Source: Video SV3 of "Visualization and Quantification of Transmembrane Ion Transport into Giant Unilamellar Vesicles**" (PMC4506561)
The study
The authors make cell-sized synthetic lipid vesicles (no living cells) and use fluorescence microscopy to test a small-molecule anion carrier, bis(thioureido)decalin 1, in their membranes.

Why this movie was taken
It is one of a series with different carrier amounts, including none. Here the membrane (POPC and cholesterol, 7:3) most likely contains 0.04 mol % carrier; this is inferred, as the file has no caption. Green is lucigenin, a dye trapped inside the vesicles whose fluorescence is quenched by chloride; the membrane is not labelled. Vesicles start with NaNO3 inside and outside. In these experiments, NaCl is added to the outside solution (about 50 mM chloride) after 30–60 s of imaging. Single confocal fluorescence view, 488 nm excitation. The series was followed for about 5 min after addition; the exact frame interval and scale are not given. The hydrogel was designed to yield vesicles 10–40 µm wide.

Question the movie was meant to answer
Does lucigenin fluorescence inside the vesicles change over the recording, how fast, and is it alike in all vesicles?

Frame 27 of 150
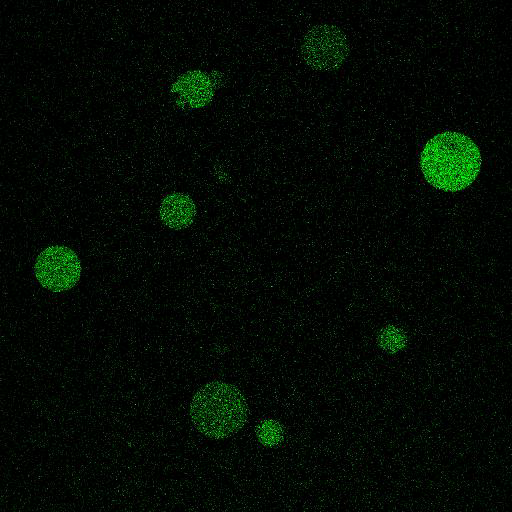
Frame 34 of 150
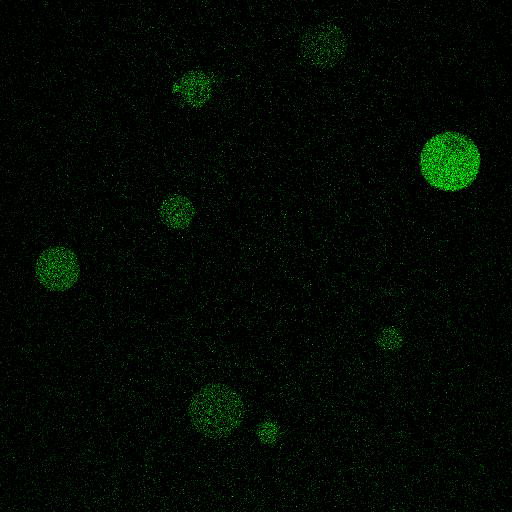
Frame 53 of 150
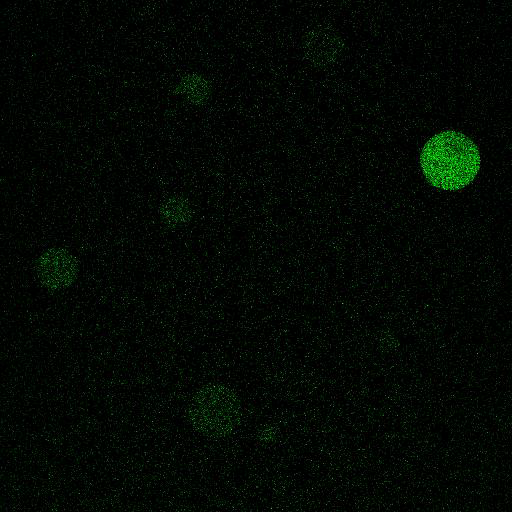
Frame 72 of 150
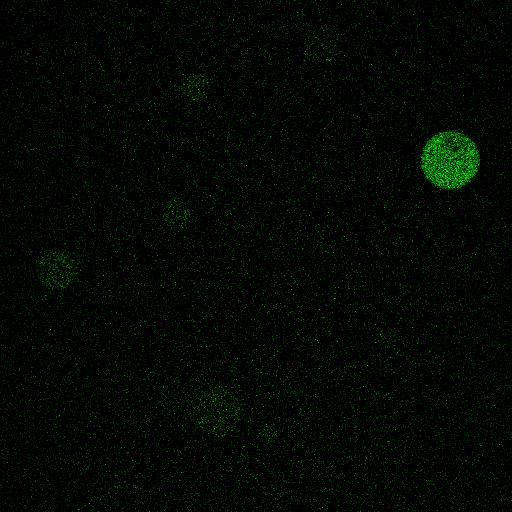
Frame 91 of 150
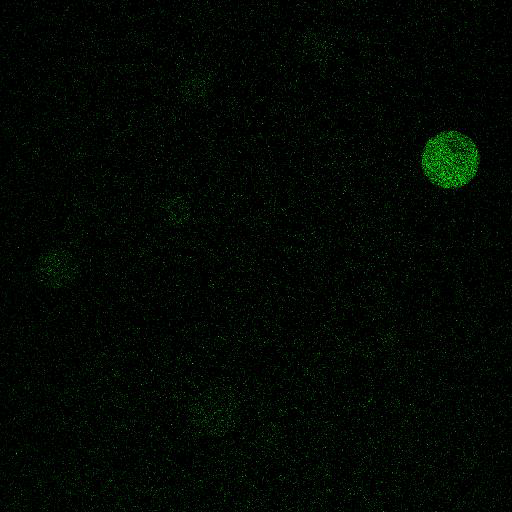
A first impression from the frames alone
One vesicle takes up chloride about ten times more slowly than its neighbours, as a separate class. Seen: from about the same onset, seven vesicles fall to about a third or less of their starting light by frame 53. The largest is still at about 85% then, and declines steadily to about half by frame 150. The large dim vesicle is nearly as wide but behaves like the seven, so size does not explain the gap, and no vesicle has an intermediate rate. Established: unequal dye loading does not change fractional collisional quenching, and at the inferred 0.04 mol % each vesicle should hold so many carriers that chance variation is negligible. Inference: the two leading causes predict different things. Stacked bilayers add resistances in series and may delay the inner signal, whereas a carrier-poor single bilayer gives a slow but immediate response. The decline starts without obvious delay and inverse light rises almost linearly. That fits one slow barrier, but it does not exclude a few closely stacked bilayers. A bulk vesicle assay would hide this class.

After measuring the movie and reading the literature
One vesicle takes up chloride far more slowly
One of eight vesicles loses its glow about ten times more slowly than its neighbours when chloride is added; the source paper plots this same vesicle, leaves it out of its average, and suspects extra membrane layers, which were not measured in this movie.

The cause of the slow vesicle is untested in this movie: there is no membrane dye and no measure of carrier. What is seen is one slow vesicle in eight, and the source paper already reports it.

Seven vesicles fall to 0.12-0.35 of their starting light by frame 53 and 0.04-0.16 by frame 150; the brightest and widest is at 0.85 and then 0.50. Its initial rise in inverse light is 0.0038 per second, against 0.035 for the dim vesicle of nearly the same width and 0.056-0.109 for the rest. Size does not explain the gap, and 'about ten times' is fair. Saturation is negligible and no frame repeats.

Two parts of the first reader's account do not hold. One vesicle does not make a class, and other experiments contain intermediate traces. Nor does the timing separate the causes: onset is 53.0 +/- 1.1 s against 48.7-52.8 s, and any delay depends on the assumed onset. Closely packed layers need give no lag (inference).

Extra bilayers remain the best explanation, at about three in four. In the paper, four of four bright-walled vesicles are slow, in order of brightness. I find the same trend in sd6 (rho -0.70, n 12; even rings only, -0.86, n 7), but it rests on the few brightest walls: below a ring value of 60 there is none (n 9). In sd7 it is not significant in clean rings (n 6), and one vesicle beside a bright aggregate is fast. In bright field the slow vesicle has a stronger outline than its size match, judged by eye. The main evidence for the rival is that one vesicle in each carrier-free experiment also falls to about half (Figs S1, S2). A vesicle with little or no carrier and a slow leak could therefore look similar.

The paper leaves no room for novelty. Its text picks out this vesicle in Fig. 2g, excludes such traces and suspects multilamellarity. SI Fig. S5 plots it as vesicle 4 and confirms 0.04 % carrier. All six experiments in Figs S5-S10 exclude at least one slow vesicle, and neither experiment at 0.1 % does. The membrane-dye test the reader proposed is the paper's Fig. 4. Later work sorts vesicles by membrane brightness for the same reason, and a review makes the point about bulk averaging.

What is left is a slope and onset for vesicle 4, which the paper plots but does not fit.

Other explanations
Carrier-poor or carrier-free single bilayer with a slow leak: about 17 %. For: immediate onset, linear F0/F, and carrier-free vesicles that fall to about 0.5 in 300 s (1 of 9 numbered in Fig. S1; 1 trace in Fig. S2, numbered to 13). Against: most carrier-free vesicles do not fall; strong bright-field outline. Not excluded.
Size alone: under 1 %; a vesicle of nearly the same width is about 9x faster.
Dye loading or detector saturation: under 2 %; fractional quenching does not depend on loading (established), at most 0.33 % of pixels at 255.
Dye that chloride cannot reach: about 2 %; F0/F keeps rising at a steady slope.
Photobleaching: about 1 %; Fig. S11 shows under 7 % in 20 min without NaCl.
Drift or change of focus in this vesicle: about 1 %; it stays sharp and in place.
Local salt mixing: about 1 %; onset close to the others.

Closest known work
PMC4506561 (opened; the source): same vesicle, same observation, same leading explanation. Left over: an initial slope and onset fit for vesicle 4, which the paper plots but does not fit, and the carrier-poor alternative, which it does not discuss.
PMC9620405 (opened by search terms): K+ transport into single GUVs; removes vesicles above the lowest membrane fluorescence to avoid multilamellar ones, and reports two rate populations with gramicidin, attributed to uneven functional incorporation and averaged in bulk assays. Differs in ion and transporter.
PMC12686261 (opened by search terms): review citing the source; says bulk LUV assays average vesicles that differ in lamellarity and lipid content.

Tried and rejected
Lag as a way to tell stacked bilayers from a carrier-poor one: undecided, because the improvement from the two-step fit depends on the assumed onset.
Single-exponential plateau and rate constant: not identifiable in most vesicles.
Wall brightness against rate in sd7: not significant in even rings only (n 6, p 0.21); aggregates contaminate the rest.
A faster-quenching inner compartment: the dark patch goes from 0.72 to 0.63 of the rest, but is dark from the start, coincides with an inner body, and was measured in a fixed window.
sd2 as a slow-vesicle control: early frames are disturbed; three vesicles dim. I first put this down to focus, but Figs S1-S2 plot such falls too, so it now counts for the carrier-free rival.

